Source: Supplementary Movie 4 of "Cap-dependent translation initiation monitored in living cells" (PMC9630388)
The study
The authors put fluorescent tags on translation initiation factors and follow their movement in living cells, by fluorescence correlation spectroscopy and single-particle tracking, to study their binding to mRNA. eIF4E is the protein that binds the 5' cap of mRNA.

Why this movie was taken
It is one of three conditions filmed in dendrites of cultured primary neurons (rat hippocampal, according to the figure legend); the others are silenced neurons (tetrodotoxin, TTX, 16 h) and neurons activated by washing out TTX. Here neurons were activated by TTX withdrawal in the presence of 250 nM torin-1, an mTOR inhibitor. They express Halo-tagged eIF4E labelled with the dye JF646; bright spots are single Halo-eIF4E molecules. Single greyscale panel, no scale bar in the frames seen. The printed clock runs from 00:00:00 to 00:20:00 without units; read as min:s:hundredths it spans 20 s, but the paper gives camera rates of 100 or 200 Hz for these experiments, so the true time scale is uncertain.

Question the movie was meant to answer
How do single eIF4E molecules move in dendrites of activated neurons when mTOR is inhibited?

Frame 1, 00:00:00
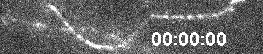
Dendrites make some of their own proteins from locally stored mRNAs, and eIF4E helps decide which ones get translated. It binds the mRNA's 5' cap and, through eIF4G, helps recruit the small ribosomal subunit. Free eIF4E should diffuse quickly along the dendrite, while eIF4E held on a large mRNA-protein complex should slow down or dwell. From other work, mTOR keeps 4E-BPs phosphorylated so that they leave eIF4E alone. Torin-1 lets them bind eIF4E and block eIF4G. TTX withdrawal restores firing, which would normally favour translation, so the movie asks whether eIF4E can engage mRNA when that activity signal arrives without mTOR.

At the start, Halo-eIF4E is distributed along thin, curved neuronal processes. The signal is beaded rather than even, with bright puncta strung along a fainter line, so many labelled molecules probably overlap and not every bead need be a single one. The weak stretch between the two bright segments may be one process dipping out of focus or holding less eIF4E, and the hazy patches nearby are probably out-of-focus neurites. The close-up shows no clear puncta outside the process. A single frame cannot separate bound from free eIF4E; that depends on which puncta persist or move.

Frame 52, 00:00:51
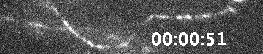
Much of the eIF4E in these dendrites is on the move, but not all of it moves alike. The processes keep their course while the beads of Halo-eIF4E along them regroup: in the straighter segment, gaps open and close and bright stretches form in new places without a consistent drift toward either end. That fits molecules diffusing back and forth inside a narrow tube rather than directed transport. Most of these beads overlap too much to follow individually.

One bright bead near the middle of the straighter segment is an exception, staying almost in place for nearly the whole interval while its neighbours change. A spot on the fainter neighbouring neurite also keeps its position, though it dims and spreads at the end. Either could be eIF4E slowed on an mRNA-protein complex, several molecules passing through a wider part, or, for the spot, a swelling that holds more molecules. A faint thread intermittently bridges the two bright segments, favouring one continuous process.

Mobile eIF4E is what torin-1 should favour, since eIF4E bound only to small 4E-BP would still diffuse readily, but this movie alone cannot show that mTOR inhibition is the cause.

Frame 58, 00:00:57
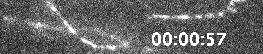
EIF4E keeps redistributing within the dendrites, but some places stay occupied. Along the curved process, a nearly continuous line of Halo-eIF4E splits into two bright stretches and the gap persists, while signal builds up around the bend. In the straighter segment, the bright stretch near its middle holds its position, whereas the bead beyond it breaks into several weaker ones. With no shared direction, this still fits diffusion in a narrow tube better than motor transport.

The spot on the fainter neurite, which had dimmed and spread, becomes compact again at nearly the same place and remains there. Its return makes one continuously bound molecule less likely; a swelling that repeatedly gathers mobile eIF4E, or a site where molecules bind in turn, probably explains it better. The persistent middle stretch could likewise be slowed, mRNA-bound eIF4E or just overlapping molecules. Torin-1 therefore need not have removed all binding, but this short interval cannot settle that.

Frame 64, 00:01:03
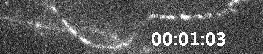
Halo-eIF4E keeps spreading and regathering inside the dendrites. Around the bend of the curved process, the bead that had built up disperses into a fainter, more even line reaching up the far arm. Diffusion down a local concentration difference would do this, whereas a fixed mRNA-bound complex should have stayed compact. The far arm now points along a very faint trace toward the straighter segment, strengthening the reading of one continuous process.

Two sites remain occupied against this turnover. The middle stretch of the straighter segment stays in place and becomes more compact as a gap clears beside it, and the spot on the fainter neurite holds its position, dimming slightly. Their persistence favours local retention over chance overlap, but slowed eIF4E on mRNA and a wider, molecule-rich part of the dendrite would look alike here. Even if some eIF4E is cap-bound, 4E-BP could still be blocking eIF4G, so dwelling would not prove active initiation under torin-1.

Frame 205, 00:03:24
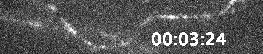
Halo-eIF4E keeps exchanging along the dendrites, and this longer interval separates sites that stay occupied from beads that wander. In the straighter segment the compact middle stretch does not hold: signal around it merges, re-forms and, from about 00:02:00, the brightest bead shifts little by little toward the curved process, while weaker beads come and go around it. Slow eIF4E, perhaps on an mRNA-protein complex, would creep like this, although molecules passing one another could exchange identity in so crowded a stretch. Beads around the bend also form, merge and fade without a shared direction, consistent with diffusion.

Two places hold out longer: the upper descending arm of the curved process and the spot on the fainter neurite, though the latter spreads and weakens. The fainter neurite's faint line runs into the curved process at that part of the arm and continues as the haze above the bend, so overlap of two neurites could supply some of the enrichment there; a wider dendrite or repeated binding could add to it. The thread linking the bright segments returns, supporting one continuous process.

Signal along the dendrite has already fallen by about a third, probably mainly through bleaching. Mostly mobile eIF4E remains compatible with torin-1 favouring 4E-BP binding, without showing that it does.

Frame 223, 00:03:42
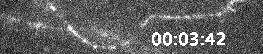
Free eIF4E appears to keep mixing along the dendrites, and the clearest case is the straighter segment. Its bright stretch near the curved process stays concentrated through most of the interval, while a bead and a gap form and shift farther along. Only at the end does Halo-eIF4E spread into a nearly even line along the whole segment. Such quick evening-out fits mobile molecules sharing a narrow tube; large, stably bound complexes should have stayed as beads.

The upper descending arm of the curved process and the spot on the fainter neurite remain occupied, although the spot brightens, then blurs and partly re-forms. For the spot this strengthens the case for local enrichment, by neurite width or repeated binding. The arm's bright stretch lies where the fainter neurite crosses, so the two overlapping neurites may account for part of it. Signal also returns to a continuous line from the arm into the bend, so bleaching alone does not explain the bend's earlier weakening.

A short spur at the straighter segment's far end keeps holding eIF4E and ends in a small rounded tip, perhaps a spine or small branch. None of this isolates torin-1's effect.

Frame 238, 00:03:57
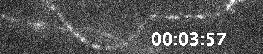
Halo-eIF4E keeps reshuffling within the dendrites, and the even line along the straighter segment proves short-lived. It breaks into beads, partly fills in, then breaks up again with beads in different places. I earlier read that line as concentration evening out, but it was probably one moment in the random crowding of a limited number of mobile molecules. Signal also thins just before the segment's far end while the end itself stays bright, perhaps because that part is thicker or is a branch point holding more eIF4E.

The curved process's upper descending arm loses its dominant bright stretch as smaller beads spread along it toward the bend. This weakens the case for lasting retention there. The spot on the fainter neurite persists, broadening and tightening in place, so it remains the best candidate for a swelling or repeated binding.

A faint trace again links the bend to the straighter segment, consistent with one continuous dendrite. Diffusion still dominates, as expected if torin-1 favours small 4E-BP-bound complexes, though unbound eIF4E would look similar.

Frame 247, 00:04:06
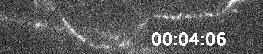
Mobile eIF4E keeps refilling and emptying stretches of the dendrite, now most clearly on the upper descending arm of the curved process. Its scattered beads first even out, then Halo-eIF4E gathers into two strong beads midway down, and these merge into one continuous bright stretch as the part above goes faint and hazy. Enrichment there therefore recurs, but the beads' failure to stay separate argues against stable mRNA-bound complexes. Overlap with the crossing neurite cannot be the whole cause, because the stretch extends well beyond the crossing. Fast molecules smeared within one exposure could also draw such a line.

In the straighter segment, beads join into a nearly continuous line that now reaches the bright far end, so the earlier thinning there was temporary and is weak evidence about dendrite thickness. The spur beside the far end still holds eIF4E. Signal builds where the far arm leaves the bend, the place where the hazy continuation of the fainter neurite meets the process.

The spot on the fainter neurite stays put and tightens, as a swelling or repeated binding would allow. Torin-1's contribution still needs the companion conditions.

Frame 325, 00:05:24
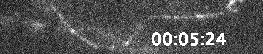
Mobile Halo-eIF4E still turns over along both dendritic segments, but lasting local enrichment appears where the far arm leaves the bend. Signal there flickers and spreads early on, then becomes a bead that holds nearly the same place while its surroundings thin. eIF4E slowed on an mRNA-protein complex could do this, as could successive molecules crowding a wider spot. The fainter neurite's hazy continuation also meets the process exactly there, so two overlapping or touching neurites are an equally simple explanation. The clock advances one count per frame and rolls over at 60, so at the paper's camera rates this whole interval lasts under a second.

On the upper descending arm, the merged stretch does not last: eIF4E regathers near its top, then thins into a line with one compact bead midway. That line now runs up into the hazy patch, probably the same dendrite leaving focus. The straighter segment again swaps beads and gaps, ending with one bead beyond its middle. The fainter neurite's spot repeatedly sharpens and broadens in place, favouring a swelling. Under torin-1, most eIF4E still looks mobile, with some places that stay fuller than their surroundings.

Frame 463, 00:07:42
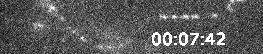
Mobile Halo-eIF4E still dominates, but the site where the far arm leaves the bend stays enriched through the interval. Its bead sharpens, spreads and weakens as signal along the bend comes and goes, yet the site remains brighter than the process on either side. One molecule held on mRNA would hardly vary like this; successive molecules in a wider spot, or the overlap with the fainter neurite's hazy continuation, explain such a fixed but fluctuating site better.

On the lower descending arm a bead also keeps returning to one place for most of the interval, away from any visible crossing. That makes it the better candidate for eIF4E slowed on an mRNA-protein complex, though a local widening would look similar.

The straighter segment alternates between lines and beads, ending as a row of four beads with a fifth apart. Their near-even spacing might suggest discrete binding sites, but the segment was almost continuous shortly before, so chance spacing of mobile molecules is likelier. That continuity also means bleaching, which has roughly halved the dendrite's signal by now, is not what opened these gaps.

A faint thread briefly joins bend and straighter segment, strongly supporting one dendrite. The descending arm's hazy upper part holds a bright bead. The fainter neurite's spot blurs, then sharpens in place, still favouring a swelling.

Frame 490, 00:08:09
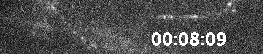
Mobile Halo-eIF4E keeps mixing along the dendrites, and the straighter segment's evenly spaced beads soon break up. They shift and merge into short lines, then regroup into two clusters joined by a faint line, which supports chance spacing over fixed binding sites. The thin stretch before the far end fills into a continuous path, then empties again. The far end finishes as two small spots, one on the process itself and one at the rounded tip of the spur, so eIF4E is held in both even while the stretch before them is nearly empty. A thicker part of the dendrite with a spine or small branch beside it would look like this.

The lower descending arm still offers the best dwelling candidate. A bead there returns to nearly the same place throughout, blurring midway and briefly joining a line toward the bend. Repeated eIF4E binding to a slow mRNA-protein complex could explain this, as could a local widening; its fluctuation argues against one stably bound molecule.

The bend and the fainter neurite's spot end diffuse and weak, possibly through redistribution, bleaching or defocus. Even if eIF4E dwells, torin-1 could still leave it unable to recruit eIF4G.

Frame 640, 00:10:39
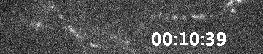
Halo-eIF4E stays mostly mobile, but the favoured sites on the descending arm shift. The lower-arm bead persists at first, then is lost, and signal gathers farther up into an elongated stretch that lasts for most of the interval while its brightness and length vary. This is the part crossed by the fainter neurite, where enrichment was seen earlier. The stretch is longer than one spot, so several molecules passing through, fast ones blurred within an exposure, or two overlapping neurites explain it more readily than one mRNA-bound eIF4E.

Where the arm enters the bend, eIF4E keeps occupying one place for the later part of the interval, sharpening and blurring there, as repeated binding, successive visits or a local widening would allow. The base of the far arm also stays brighter than its surroundings, as expected if the second neurite meets the process there. The fainter neurite's spot sharpens again, so bleaching alone did not cause its weakening.

The straighter segment swaps beads and gaps, briefly filling toward its far end, which regains strong signal. A thicker part or branch point there, holding many molecules, remains plausible. Repeated occupancy still cannot show whether torin-1 lets eIF4E engage eIF4G.

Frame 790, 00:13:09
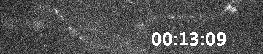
Halo-eIF4E keeps exchanging along the dendrites, but the straighter segment now empties unevenly. The half next to the curved process becomes nearly dark first, while eIF4E keeps occupying the middle and the part beyond it. Late in the interval a weak bead holds one place near the middle while both sides are dark. Slowed, mRNA-bound eIF4E could do this and is easier to argue for now that few neighbours overlap it, although a brief run of successive molecules is possible.

The lasting enrichment is at the far end. The process there stays bright, and the rounded tip of the spur beside it brightens while the dendrite leading to it fades. New eIF4E must therefore be reaching the spur, and probably lingers there. A spine would do this if its neck slowed exit; thin spine necks are thought to confine molecules (PMC4255500). A thicker branch or repeated binding remains possible.

At the bend, eIF4E first keeps a bead near one place, then spreads along the bottom and reappears as a bead closer to the far arm before fading. The descending arm's elongated stretch dissolves into a longer line, and a bead recurs near the arm's top.

The fainter neurite's spot persists, then ends diffuse. Bleaching continues throughout, but the bright far end shows its effect is not uniform.

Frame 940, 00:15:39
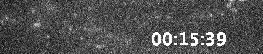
Fewer labelled Halo-eIF4E molecules now seem to be visible at once, so the dendrites look less like lines and more like scattered spots, nearer to single molecules. The bead that held its place near the middle of the straighter segment disappears soon after the interval begins and does not return, through unbinding, bleaching or both. Another bead can be followed from near the middle toward the curved process, and others come and go elsewhere, with no shared direction. Cumulative bleaching probably explains much of the thinning, though defocus could add to it.

The descending arm still carries a faint line partway through, but ends as a few separate dots. Where it enters the bend, eIF4E forms a compact, bright bead that shifts slightly back up the arm, stays there for a while, then moves back toward the bend and weakens. Such slow, short-range movement is a candidate for eIF4E on an mRNA-protein complex, but a few successive mobile molecules would look similar.

The far end stays enriched for most of the interval, most strongly at the tip of the spur, then breaks into weaker spots, so its retention varies. The fainter neurite's spot sharpens again in place, still fitting a swelling or repeated binding. Torin-1's effect remains unresolved.

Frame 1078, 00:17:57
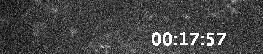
Mobile Halo-eIF4E still redraws the dendrites, and the descending arm again becomes a faint, nearly continuous line into the bend before breaking up. The scattered dots I took earlier as a lasting shift toward single molecules were therefore partly momentary sampling, although the overall fading, probably from bleaching, continues.

At the bottom of the bend, the bead seen where the arm enters does not simply return to one favoured place. It is present, at varying sharpness, through most of the interval and creeps a short way along the bend toward the far arm, then loosens into weaker spots. Slow eIF4E on an mRNA-protein complex would move like this; a chain of successive molecules is possible but less simple.

In the straighter segment, a compact bead near the curved process comes and goes. A second bead beyond the middle first moves back toward the curved process, then reverses and travels toward the far end, crossing about a third of the segment. Such a reversal fits diffusion rather than steady transport. The far end re-forms and later dims.

The fainter neurite's spot dims toward a haze but keeps its place, as expected of a swelling with fewer unbleached molecules in it. Slow or dwelling eIF4E would not show that torin-1 permits eIF4G recruitment.

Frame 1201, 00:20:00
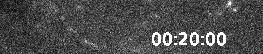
Individual Halo-eIF4E spots can now be followed in the thinned dendrites, and one shows how they move. In the straighter segment a weak spot near the far end moves toward the curved process, turns back at about 00:18:45, then brightens and stays close to one place beyond the middle for most of the remaining time. Movement, reversal and pause suit a molecule that diffuses and is sometimes slowed, perhaps on mRNA, although an exchange with another molecule cannot be excluded.

At the bend, eIF4E stretches into a short line, fades, returns as a bead, then appears farther along and disperses, so the slow bead there is gone. The last strong stretch lies on the lower descending arm, probably molecules moving within an exposure or several close together. The fainter neurite's spot remains detectable in place, sharpening and fading.

Local enrichment outlasts the general fading at the straighter segment's far end. It finishes as two compact spots, one on the process and one at the tip of the spur, brighter than anything else left. A thicker part with a spine or side branch, or repeated mRNA binding, could explain this.

Overall, most eIF4E diffuses and a few spots move slowly or pause. Mobility fits torin-1 favouring 4E-BP binding, but attributing it to mTOR inhibition requires comparing tracked molecules with the silenced and torin-free activated neurons.

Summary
EIF4E binds the mRNA 5' cap and, through eIF4G, helps recruit ribosomes. From other work, 4E-BP1 competes with eIF4G for eIF4E (PMC6682726); torin-1 should favour this block, while TTX withdrawal restores firing that would normally favour translation.

At clock 00:00:00, Halo-eIF4E fills thin dendrites as crowded beads along near-continuous lines. Most beads form, merge and fade within about ten frames without a shared direction, as expected of diffusion in a narrow tube. A few last longer: a mid-segment bead until 00:00:51, the brightest straight-segment bead creeping toward the curved process from about 00:02:00 to 00:03:45, a lower-arm bead until after 00:08:09, and a weak mid-segment bead that vanishes at about 00:13:24. One bead shifts slowly around the arm and bend (about 00:14:30 to 00:18:06), and a late spot reverses at about 00:18:45. Some places stay bright throughout most of the movie: the fainter neurite's spot, and two places where that neurite crosses or meets the curved process. Signal along the dendrite fades from the start, halving by about 00:07:00 and ending near a fifth, probably mainly by bleaching. The clock counts one per frame, so at the paper's 100 or 200 Hz the movie lasts only about 6 to 12 s.

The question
The movie answers partly. In activated neurons with mTOR inhibited, most eIF4E appears mobile, moving back and forth without consistent transport; the changed bead patterns at 00:00:00, 00:03:24, 00:05:24 and 00:10:39 show this. A smaller set moves slowly or pauses for roughly 50 to 200 frames, as expected of eIF4E on large mRNA-protein complexes, although successive molecules could sometimes look alike. Early crowding and bleaching prevent a bound fraction or diffusion coefficient from being estimated here. Beads reshuffle at a broadly similar pace per frame in the companion torin-free activated dendrite, where some spots stay near one place for several hundred frames. Longer dwelling without torin-1 would fit the expected effect, but one dendrite per condition, with unequal labelling, cannot establish it. High mobility fits eIF4E held by small 4E-BPs; free eIF4E would look similar.

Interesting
First, eIF4E stays enriched at the straighter segment's far end and in the rounded tip of the spur beside it, which holds signal in nearly every frame and brightens from about 00:12:00 to 00:15:00 while the shaft fades. I am sure of the enrichment, unsure of its cause: a spine whose neck slows exit, a thicker branch, or repeated mRNA binding. Spine markers, a volume-filling dye, local photoactivation and a cap-binding-deficient eIF4E mutant would separate these, and a nascent-protein reporter could test translation there.

Second, the fainter neurite's spot persists in one place from first to last frame. A swelling seems likelier than a stable complex. Co-imaging a membrane marker and tagged mRNA, with focus tracking, would test this.

Third, the enrichments on the upper descending arm and at the base of the far arm coincide with the other neurite's path. They may be overlap or contact between neurites rather than eIF4E binding sites; confidence is moderate. A sparse membrane label in three dimensions would tell.

